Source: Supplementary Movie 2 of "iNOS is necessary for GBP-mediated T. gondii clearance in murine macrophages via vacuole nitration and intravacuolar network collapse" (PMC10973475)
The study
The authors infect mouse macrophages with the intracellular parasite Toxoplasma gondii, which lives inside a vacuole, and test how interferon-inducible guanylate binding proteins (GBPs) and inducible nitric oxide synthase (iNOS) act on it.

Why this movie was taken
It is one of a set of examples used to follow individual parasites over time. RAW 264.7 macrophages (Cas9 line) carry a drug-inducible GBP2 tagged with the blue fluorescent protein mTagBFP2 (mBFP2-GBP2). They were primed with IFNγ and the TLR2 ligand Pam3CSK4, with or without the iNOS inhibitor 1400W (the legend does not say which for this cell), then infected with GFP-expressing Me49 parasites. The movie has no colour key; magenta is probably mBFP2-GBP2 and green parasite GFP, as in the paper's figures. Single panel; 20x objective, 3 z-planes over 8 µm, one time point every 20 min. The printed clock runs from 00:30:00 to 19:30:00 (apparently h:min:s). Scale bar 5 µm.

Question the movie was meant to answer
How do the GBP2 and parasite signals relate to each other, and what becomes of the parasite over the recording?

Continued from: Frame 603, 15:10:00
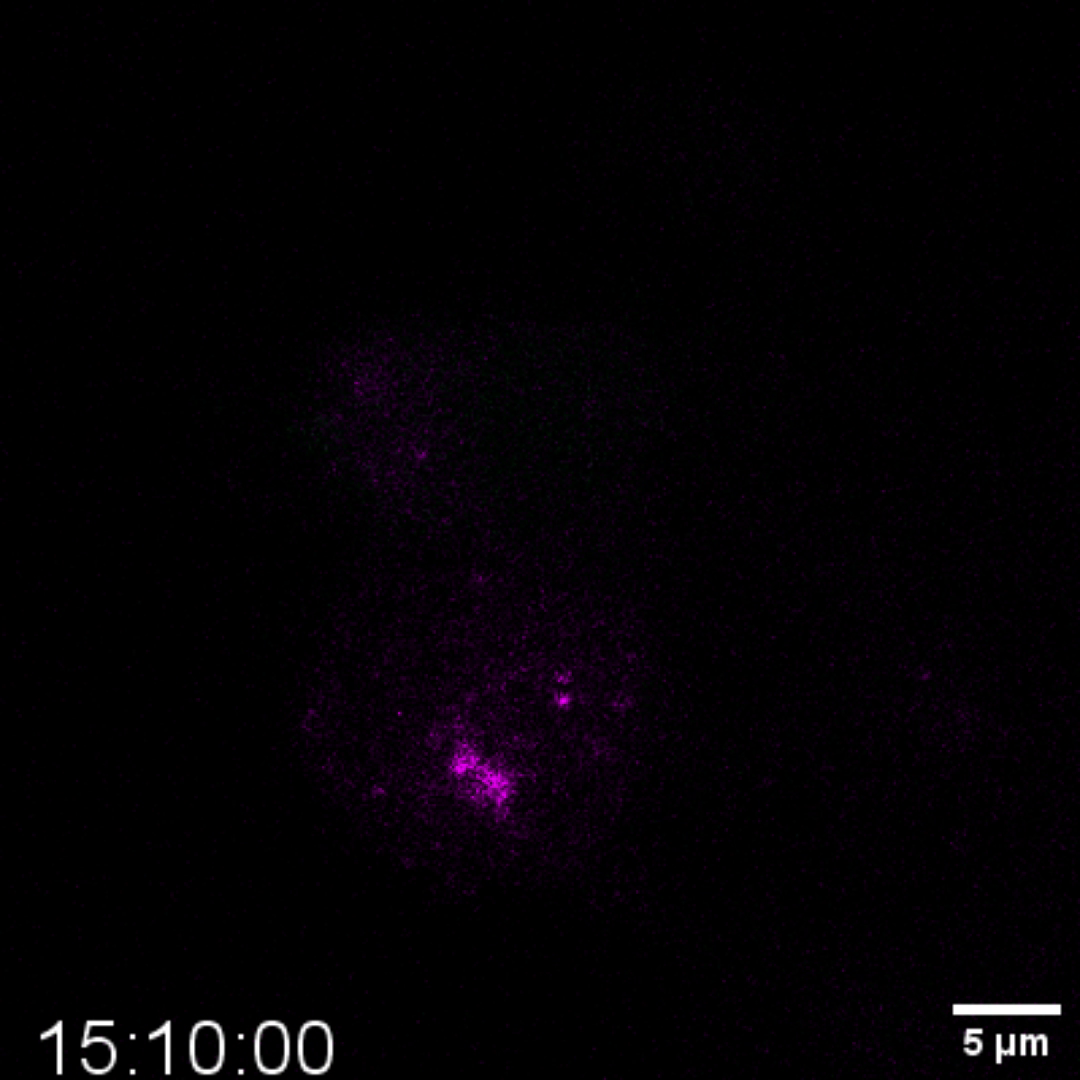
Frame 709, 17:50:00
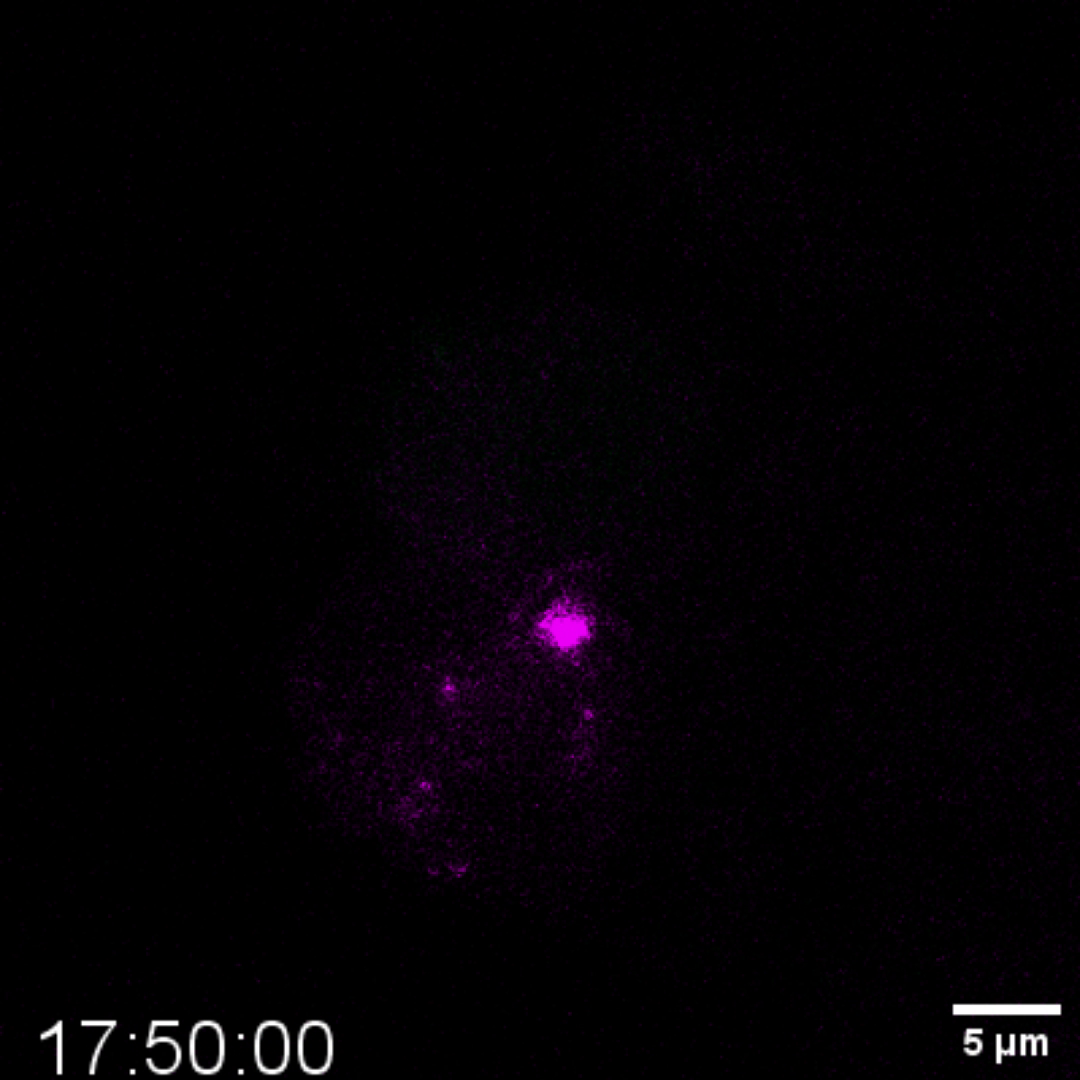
The old GBP2 body probably survives rather than breaking down, and it stays free of detectable parasite GFP nearly fifteen hours after the first egress. It remains dim and loose through 16:50, partly recovering at 15:50, as it travels toward the boundary with the GFP-filled macrophage. By 17:10 it is a bright, round body about 2 µm wide, and it is still dense at 17:50. Movement through depth explains this better than disassembly, even though nearby puncta stayed sharp, because they may lie at another depth.

A faint GBP2 tail at 17:10 lies within about 1 µm of the loose material seen 20 minutes earlier. The remnant may therefore have compacted, or a separate dense body may have entered the imaged planes. With no GFP there, new parasite targeting is not supported.

The neighbouring macrophage still holds its diffuse GFP at an unchanged level, ten hours after the haze appeared, and has no GBP2 body of its own. Its diffuse GBP2 is fainter, through spreading, bleaching or reduced protein, but the retained GFP argues strongly against lysis. It shows little degradation or escape of the parasite protein. Scattered GBP2 puncta continue without a parasite, and the departed bright parasite's fate remains unresolved.

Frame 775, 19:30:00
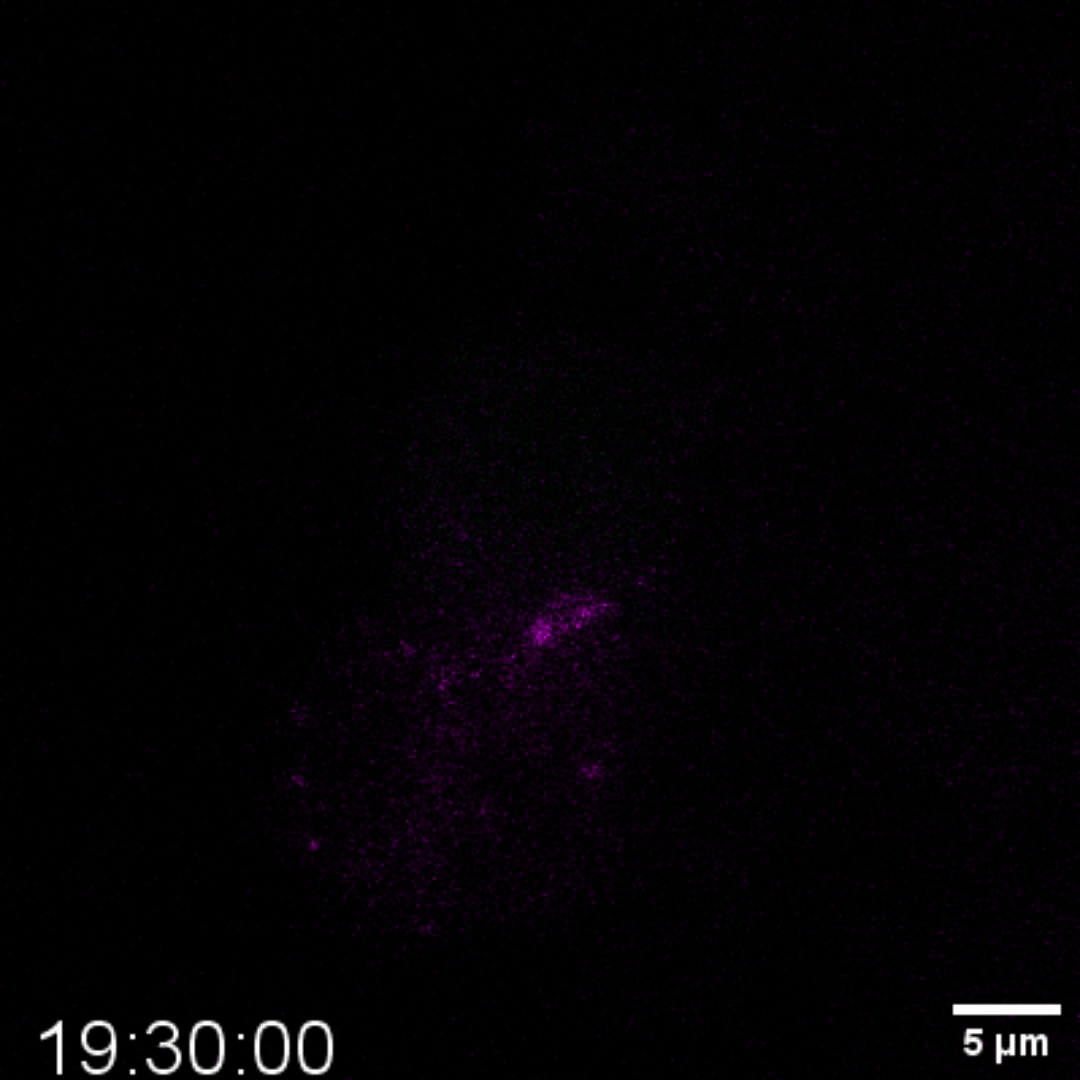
The movie ends with two touching macrophages that carry different legacies: one is filled with GFP, probably released by a dead parasite, and the other still holds its GBP2 body more than 16 hours after the first egress. The body is now parked at the boundary between them and shifts only about 1–2 µm per 20 minutes, against steps of up to 7.5 µm earlier, so it may be wedged or anchored there. It becomes dimmer and grainier at 18:30, recovers by 18:50, and is a dense rod about 3 µm long at 19:10. By 19:30 it is a faint streak about 4 µm long. The puncta are dim too, so tilt or focus is likelier than disassembly, but no later frame can show recovery.

The GFP-filled macrophage is rounded, about 13 µm across, and its diffuse GFP has not fallen in twelve hours although its GBP2 is barely visible, so its membrane is probably intact. Diffuse GBP2 also persists in the neighbour. No bright parasite returns. Overall, one parasite apparently left a lopsidedly targeted vacuole intact, leaving GBP2 behind; a later one, beset by GBP2 puncta, probably lost its cytoplasm into its host cell; and a bright, uncoated one disappeared without visible lysis or replication.

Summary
IFNγ-primed macrophages defend their cytoplasm by loading IRGs and GBPs onto the Toxoplasma vacuole, which other work shows can rupture it. Here a macrophage already expresses diffuse and punctate mBFP2-GBP2 at 00:30. An uncoated GFP-positive parasite appears at 01:50; by 02:10 GBP2 gathers along one side, then rises sharply over one end by 02:50. By 03:10 a bright, uncoated parasite lies outside the cell, while a dense GBP2 body stays behind, probably on collapsed vacuole membrane.

From 05:10 to 12:10 one or more bright parasites visit, without a clear GBP2 coat. One of two neighbouring parasites fades from 06:10 as GBP2 puncta gather on it. From 07:30 a weak GFP haze appears and fills one macrophage, peaks by about 09:10 and stays to the end, while the adjoining cell with the old GBP2 body remains GFP-free. That parasite has probably been permeabilized, releasing its GFP into its host. The bright parasite disappears by 12:30, more likely by leaving than by lysis. The GBP2 body persists to 19:30, and both macrophages appear unlysed.

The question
The movie answers this partly. From 02:10 to 03:10 GBP2 accumulates lopsidedly against a parasite, which then separates from it with bright, compact GFP. This supports the authors' egress label. However, GFP halves at 02:50, other parasites are nearby, and the authors' killed example (Supplementary Movie 1) leaves a similar GBP2 body, so killing with exchange between 20-minute frames cannot be excluded. No closed GBP2 ring appears. The later pair shows a contrast: the parasite with GBP2 puncta dims while its host cytoplasm gains GFP, whereas its uncoated neighbour stays bright. GBP2 thus marks a probable killing as well as an egress. No replication was seen, the bright parasites' final fates remain unknown, and without 1400W status the movie cannot assign a role to iNOS.

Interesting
First, one macrophage fills with GFP as the faded parasite loses its own and keeps it for about twelve hours. In fibroblasts, permeabilization of Toxoplasma is followed within about an hour by host necrosis and loss of cytosolic protein (PMC2629126); this macrophage appears to survive. The haze and its confinement to one cell are well supported; its source is likely but not proven, since an unseen parasite or autofluorescence could contribute. A second parasite marker, a membrane-integrity dye and an uninfected control would test it.

Second, the GBP2 body outlasts egress by over 16 hours. The macrophage may be slow to clear GBP2-coated membrane, or may store GBP2 as an aggregate. Persistence is fairly certain, its composition is not; a vacuole-membrane marker such as GRA7, with ubiquitin or LC3 and electron microscopy, could tell.

Third, bright parasites stay at the macrophages for hours without acquiring a GBP2 coat. They may be extracellular, wedged between the two cells, or inside untargeted vacuoles. The missing coat is well supported, but location and identity are not. Staining surface SAG1 before permeabilization, with faster imaging, would separate these.

